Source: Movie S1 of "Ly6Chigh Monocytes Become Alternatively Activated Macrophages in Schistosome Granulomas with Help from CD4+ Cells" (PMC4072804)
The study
The authors use intravital confocal microscopy, flow cytometry and cell transfer in mice to ask where the macrophages that gather around Schistosoma mansoni eggs in the liver come from, and how blood monocytes behave there.

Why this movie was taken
It is the high-magnification baseline, from the exposed liver of a living, anaesthetised, uninfected Cx3cr1 gfp/+ mouse, with no parasite eggs. Green is GFP from the CX3CR1 locus, which labels monocytes and macrophages (some other cells, such as some T cells, can also carry it). Blue is host nuclei (injected Hoechst 33342). Red is tissue autofluorescence, showing tissue structure. White and yellow lines are tracks of single GFP+ cells, drawn by the authors; the two colours mark two groups of cells. Single panel. Z stacks were taken every 30 s; the printed clock (min:s) runs from 00:00 to 29:30. It is not stated whether this movie shows a projection or a single plane. Playback 6 frames per second. Scale bar 50 µm.

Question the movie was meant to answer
How do GFP+ cells behave in the liver sinusoids of an uninfected mouse, and do all of them behave alike?

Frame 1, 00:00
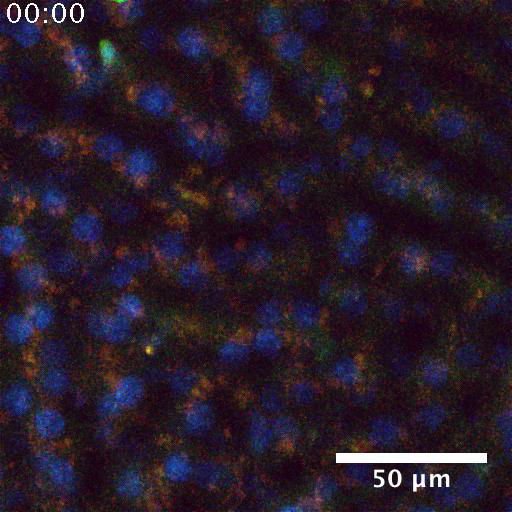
This is the resting liver, where plates of hepatocytes are separated by sinusoids, narrow capillaries lined by fenestrated endothelium. Portal and arterial blood percolates through them slowly enough for leukocytes to touch the wall. The hepatocytes supply most of the large, round Hoechst-stained nuclei, about 10 µm across, and some of the close pairs are probably binucleate cells. Their granular autofluorescence outlines the plates, and the dark oblique lanes between them are probably sinusoids, although no vessel dye confirms this.

In other work, blood monocytes express CX3CR1, most strongly the Ly6C-low subset that crawls along endothelium, whereas most resident Kupffer cells express little. GFP should therefore pick out mainly monocytes here, though it cannot identify the subset or exclude some T cells. The experiment asks whether these cells stay put, crawl or pass through when no egg is recruiting them.

At the start, GFP+ cells are sparse. One compact, slightly elongated cell, roughly 5 by 9 µm, lies beside a hepatocyte plate over a small Hoechst-stained nucleus that may or may not be its own. A second GFP signal nearby is cut off by the field's edge, so its shape cannot be judged. Fainter GFP patches may be dimmer or deeper cells. The tiny spot bright in both GFP and autofluorescence channels is more likely a pigment granule. Nothing clusters, as expected without eggs; motility cannot yet be judged.

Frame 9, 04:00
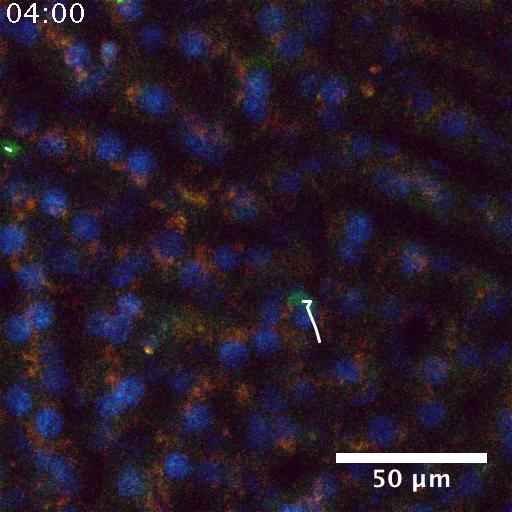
Without any egg to recruit them, GFP+ cells are already patrolling the liver, crawling rather than being swept along. The tracked cell, one of the faint patches at the start, covers about 15 µm in 3 min (roughly 5 µm/min), then turns sharply around a neighbouring nucleus. Sinusoidal blood typically moves at tens to hundreds of µm per second, so the cell must be gripping a surface, probably endothelium through integrins such as LFA-1, which patrolling monocytes need in other vessels (PMC5742122). It brightens as it goes, probably by moving into focus.

A second GFP+ cell enters from the field's edge, while a dimmer untracked patch shifts steadily about 24 µm in a roughly opposite direction. The varied headings also argue against passive drift.

The first bright cell is a crawler too. Between 00:30 and 01:30 its GFP body moves about 8 µm along the hepatocyte plate, dimming until it is lost by about 03:00, while the small Hoechst-stained nucleus stays where it was. That nucleus therefore probably belongs to another sinusoidal cell that the GFP+ cell crept off, and the dimming suggests that it also changed depth.

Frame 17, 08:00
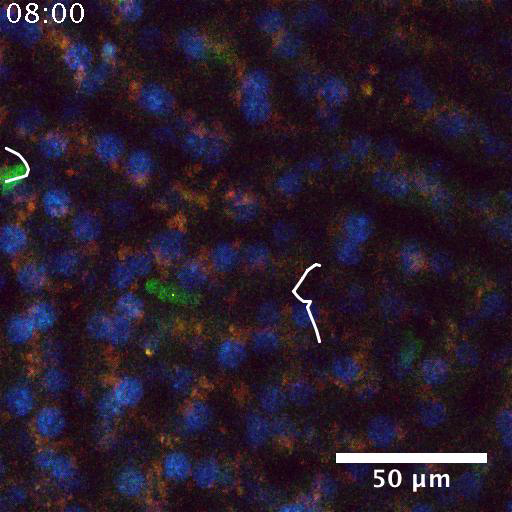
The GFP+ cells are reversing as well as crawling, and some now come and go abruptly. The cell at the field's edge follows a tight U-turn back toward where it entered, about 18 µm in 4 min but far less net displacement. Such looping fits adhesive scanning of a branching sinusoid wall rather than drift. The central tracked cell stretches thin as it advances, then becomes compact and slows from about 06:30. By 08:00 it has vanished within 30 s, so it probably either let go into the blood or left focus.

In the same 30 s, a cell about 18 µm long appears beside a hepatocyte plate and receives the authors' second track type. Its narrow shape suggests a monocyte stretched along a sinusoid. It is too far (about 50 µm) to be the vanished cell crawling, but flow could have carried either one, and entry from another depth is possible. A fainter GFP+ cell also emerges with little net movement, while the dim untracked cell keeps crawling at about 3 µm/min.

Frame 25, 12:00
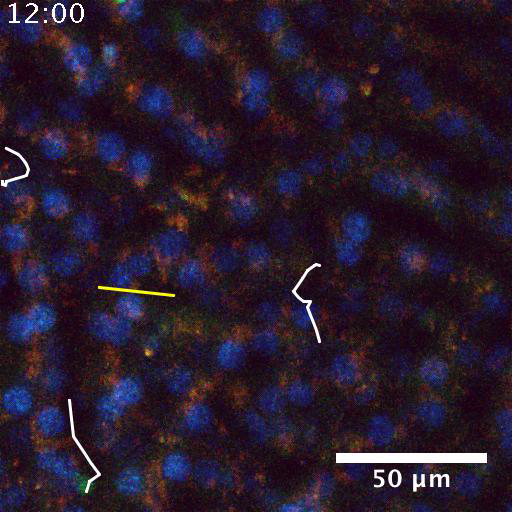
The GFP+ cells now show two very different speeds. The elongated cell that appeared at 08:00 travels about 25 µm along its plate in 30 s (about 50 µm/min), reaching the mouth of a dark lane between plates, probably a sinusoid, by 08:30. That is roughly ten times the crawling speed yet probably well below free flow, so this cell is probably being pushed along a narrow vessel with only brief wall contacts. This fast transit accounts for its abrupt arrival. The estimate rests on two time points, and the different track type may mark this behaviour.

At 09:00 it is gone from there, and the brightest GFP+ cell so far, about 14 µm long, appears some 40 µm away down that same lane. This may be the fast cell after turning the corner, although the authors track the two separately and another cell could have arrived in the 30 s gap. The GFP body followed by the new track then loses about two thirds of its peak brightness in 30 s and slows from about 24 to 14 µm/min, then to 6–10 µm/min, with a turn at about 11:30. The slowing looks like adhesion taking hold; the dimming probably means a change of depth, unless the bright cell was swept on and a dimmer one remained.

The U-turning cell leaves the field, and the faint emerging cell disappears. The dim untracked cell still crawls at about 4 µm/min. Nothing accumulates.

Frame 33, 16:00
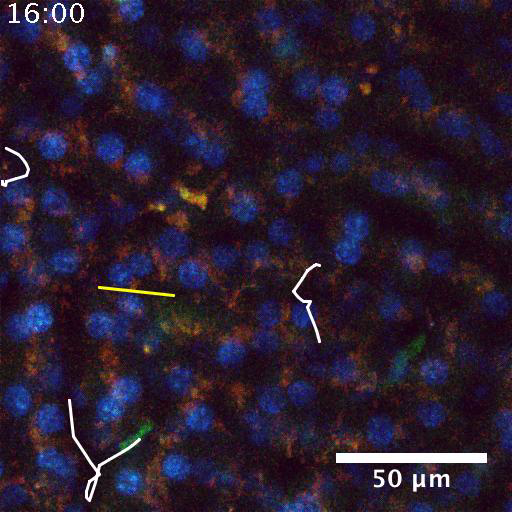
The monocyte-like cell that had slowed after following the dark lane is now firmly in crawling mode, and it appears to be choosing among sinusoid branches. It creeps a few µm on, reverses at about 13:00, doubles back to its earlier turning point by 14:00, then takes a different path for about 16 µm at roughly 6–9 µm/min. As it runs straight, it brightens and stretches to about 14 µm, as a polarised cell pulling itself along a narrow vessel might. Backtracking and re-choosing a route fit adhesive patrolling of the wall, not passive carriage.

Fast transit probably continues alongside: two GFP+ bodies 12 µm apart beside a plate at 13:30 are absent at 13:00 and 14:00. They could be two cells, or one moving cell caught twice within the stack.

Elsewhere, a GFP+ cell gradually emerges from 14:30, stretches to about 19 µm and changes shape with little displacement, so it is probably adherent. It occupies the same place as the faint cell that came and went between 07:00 and 08:30, so either this stretch is visited repeatedly or one cell keeps moving in and out of depth. Nuclei have sharpened steadily since the first minutes, so the imaged depth is probably drifting. The stationary autofluorescent patch, perhaps a Kupffer cell, probably sharpens for that reason.

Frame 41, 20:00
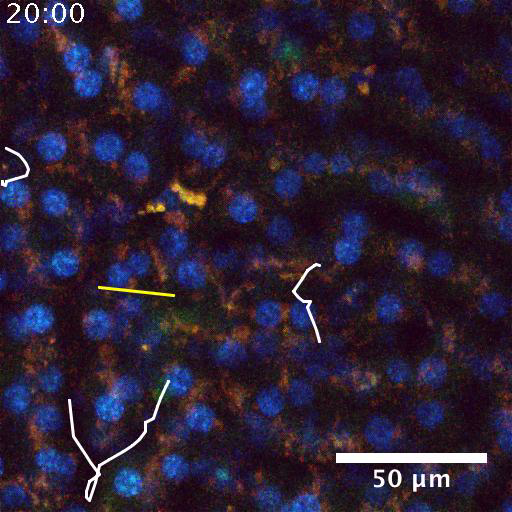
The tracked monocyte-like cell is still crawling, but in a pause-turn-go rhythm, as if testing a bend or branch before committing. After its straight run it nearly stalls, advancing only about 3 µm from 16:30 to 17:30 while it becomes shorter, broader and brighter. It then turns more steeply between hepatocyte nuclei and speeds up to roughly 7 µm/min. A compact cell at a stall is probably re-polarising, withdrawing its old front and extending a new one while adhesions hold it against flow. Its net advance, about 21 µm in 4 min, matches earlier crawling. By 20:00 only faint GFP remains beside a hepatocyte nucleus, probably because the cell is climbing or descending out of focus, since a released cell should vanish abruptly.

The long, probably adherent cell dims at 16:30 and is gone by 17:30. It stayed in view only 2–3 min, so it detached or changed depth. GFP+ cells still do not accumulate, as expected of surveillance without eggs.

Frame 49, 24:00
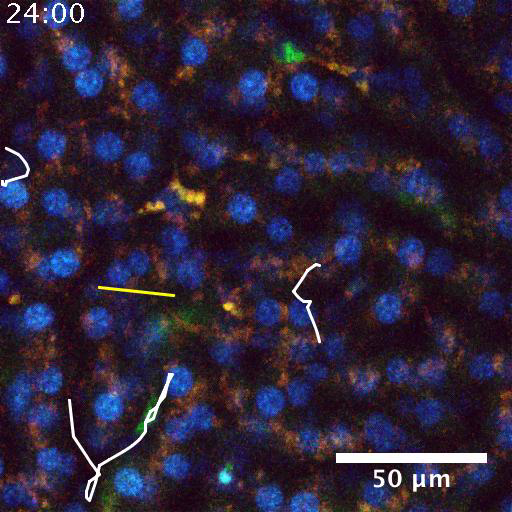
The tracked monocyte-like cell is still holding the sinusoid wall and has turned back along its own path, so it is scanning the vessel in both directions. It advances only about 2–3 µm after 20:00 and stalls beside a hepatocyte nucleus until about 21:30. By 22:00 it has reversed roughly 8 µm, then works slowly further back with a small loop. It brightens and stretches into a thin body about 13 µm long, consistent with re-polarised crawling. Its return supports the earlier view that it had faded by changing depth, not by detaching.

Other GFP+ cells stay put. An angular cell about 9 µm across brightens in place, as does a small cell with GFP beside a compact, intensely Hoechst-stained nucleus. The angular cell may be an adherent monocyte or macrophage; the small one may be a lymphocyte or a dying cell. Nearby autofluorescent spots also sharpen, so a focus shift probably explains some of this brightening, and neither cell need be newly arrived.

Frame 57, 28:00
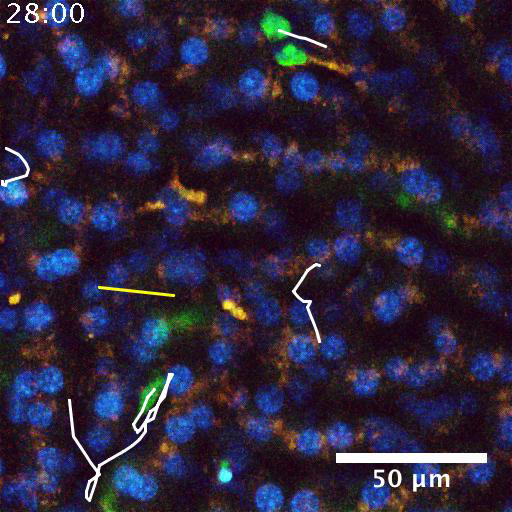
The tracked monocyte-like cell shuttles along the same stretch of presumed sinusoid for a second time, so it is scanning locally rather than travelling through. It drifts a few µm further back until about 25:30, pivots near 26:00, then crawls about 15 µm by 28:00, reaching roughly 8 µm/min after 26:30. Its return path lies about 4 µm to the side while adjacent nuclei hold position, so it may be using another part of the wall. It also becomes broader and brighter.

A second GFP+ cell emerges faintly from 25:30, probably from another depth, and crawls at roughly 8 µm/min for about 17 µm. It passes the angular cell, which stays put, and rounds up to about 10 µm. The two overlap in projection at 26:30, yet neither visibly changes course, so nothing suggests recruitment. The angular cell may be a resident macrophage or an arrested monocyte.

Other static GFP+ bodies brighten along with sharpening autofluorescent patches, which again suggests a focus shift.

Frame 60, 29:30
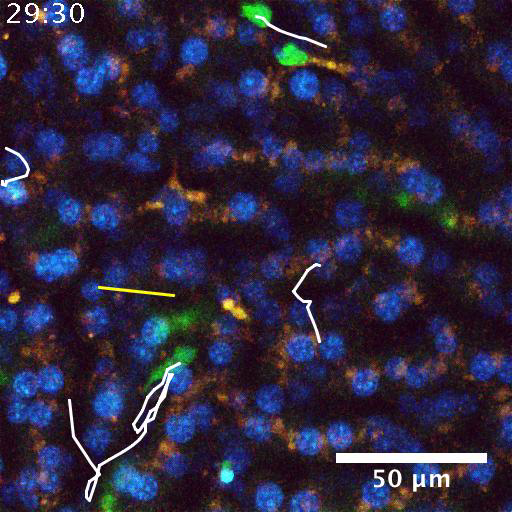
The tracked monocyte-like cell finally pushes past the place where it stalled around 20:00–21:30, so that point was a pause or choice point and not a dead end. It advances about 12 µm at roughly 8 µm/min, bends around the hepatocyte nucleus and stretches to about 18 µm, with a broad front and a tapering rear. That shape fits a front extending while the rear still adheres. Local back-and-forth scanning can therefore precede onward travel.

The second crawler leaves the angular cell behind at about 6 µm/min, while the angular cell and the diffuse GFP+ patch ahead of the first crawler hold position, so the encounter produced no visible clustering.

Over 29:30, GFP+ cells in this uninfected liver do not behave alike: several crawl with turns and reversals, one moved about ten times faster, and some stay put. Fast and slow need not be two kinds of cell, because the fast one may have been captured to become this very crawler at 09:00. The crawling resembles patrolling by Ly6C-low monocytes elsewhere, but GFP alone cannot establish that identity.

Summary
In this resting liver, GFP+ cells use the sinusoids in several ways. Blood percolates between hepatocyte plates, and cells that grip the endothelium can crawl independently of flow. From 00:00 to 08:00 one cell crawled at about 5 µm/min and turned sharply, another made a U-turn at the field's edge, and the first bright cell crept away from a nucleus that stayed behind. Between 08:00 and 08:30 an elongated cell moved about 25 µm in 30 s, probably pushed by blood. At 09:00 it was gone and a bright cell appeared about 40 µm away in a connecting lane; this third tracked cell slowed from about 24 to 6–10 µm/min. It then crawled, stalled at apparent branch points, reversed, re-scanned one stretch twice (20:00–28:00), and pushed past its earlier stopping point by 29:30. It alternated between compact and stretched shapes, as expected of a cell that re-polarises while adherent. A second crawler passed a stationary angular cell from 25:30 without stopping. More GFP+ cells were visible late, but nuclei sharpened and changed steadily throughout, so a slow drift in depth probably explains much of this. I saw no clustering.

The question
The movie answers partly. GFP+ cells do not all behave alike. Crawlers moved at roughly 3–10 µm/min with turns, reversals and pauses, which overlaps patrolling speeds in kidney vessels (about 9 µm/min; PMC5742122). One cell travelled straight at about 50 µm/min (08:00–08:30) and carries the only track of the second type, so the authors' groups probably separate slow crawling from fast passage. Other GFP+ cells stayed put, most clearly the angular cell (24:00–29:30). The fast behaviour rests on one two-point track, and 30 s sampling would miss cells in free flow. Fast and slow may also be two phases of one cell: in the authors' wider Movie S2, which covers this same field at another time, one GFP+ cell moves about 46 µm in 1 min and then almost stops. Without a vessel or subset marker, sinusoidal position and monocyte identity remain inferred, and lymphocytes such as iNKT cells also crawl in liver sinusoids (PMC7527534).

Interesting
1. The third crawler searched one stretch repeatedly, returning about 4 µm to the side. It may be sensing a local endothelial or Kupffer-cell cue, or merely turning at random. The retracing is clear; its cause is a guess. Labelling vessels and Kupffer cells, blocking LFA-1, and comparing turning with a random-walk model would test this.

2. The angular GFP+ cell adjoins a thin autofluorescent strand about 15 µm long (24:00, 29:30), and faint GFP was already there at 16:00. In Movie S2 the strand is present but the angular cell is not beside it, so the strand is probably a separate structure and the cell a temporarily arrested monocyte rather than a fixed resident macrophage. The diffuse GFP+ patch ahead of the third crawler, faint from 00:00, persists in both recordings and is a better candidate for a resident cell. F4/80 and Ly6C labelling and longer imaging at a fixed depth would help.

3. A small, stationary cell has an intensely Hoechst-stained nucleus with GFP to one side (24:00–29:30), and it is seen in Movie S2 too. It could be a lymphocyte, a dying GFP+ cell, or a corpse held by a phagocyte. The compact nucleus is clear; death is uncertain. Annexin V, a caspase reporter and CD3 labelling would distinguish these.

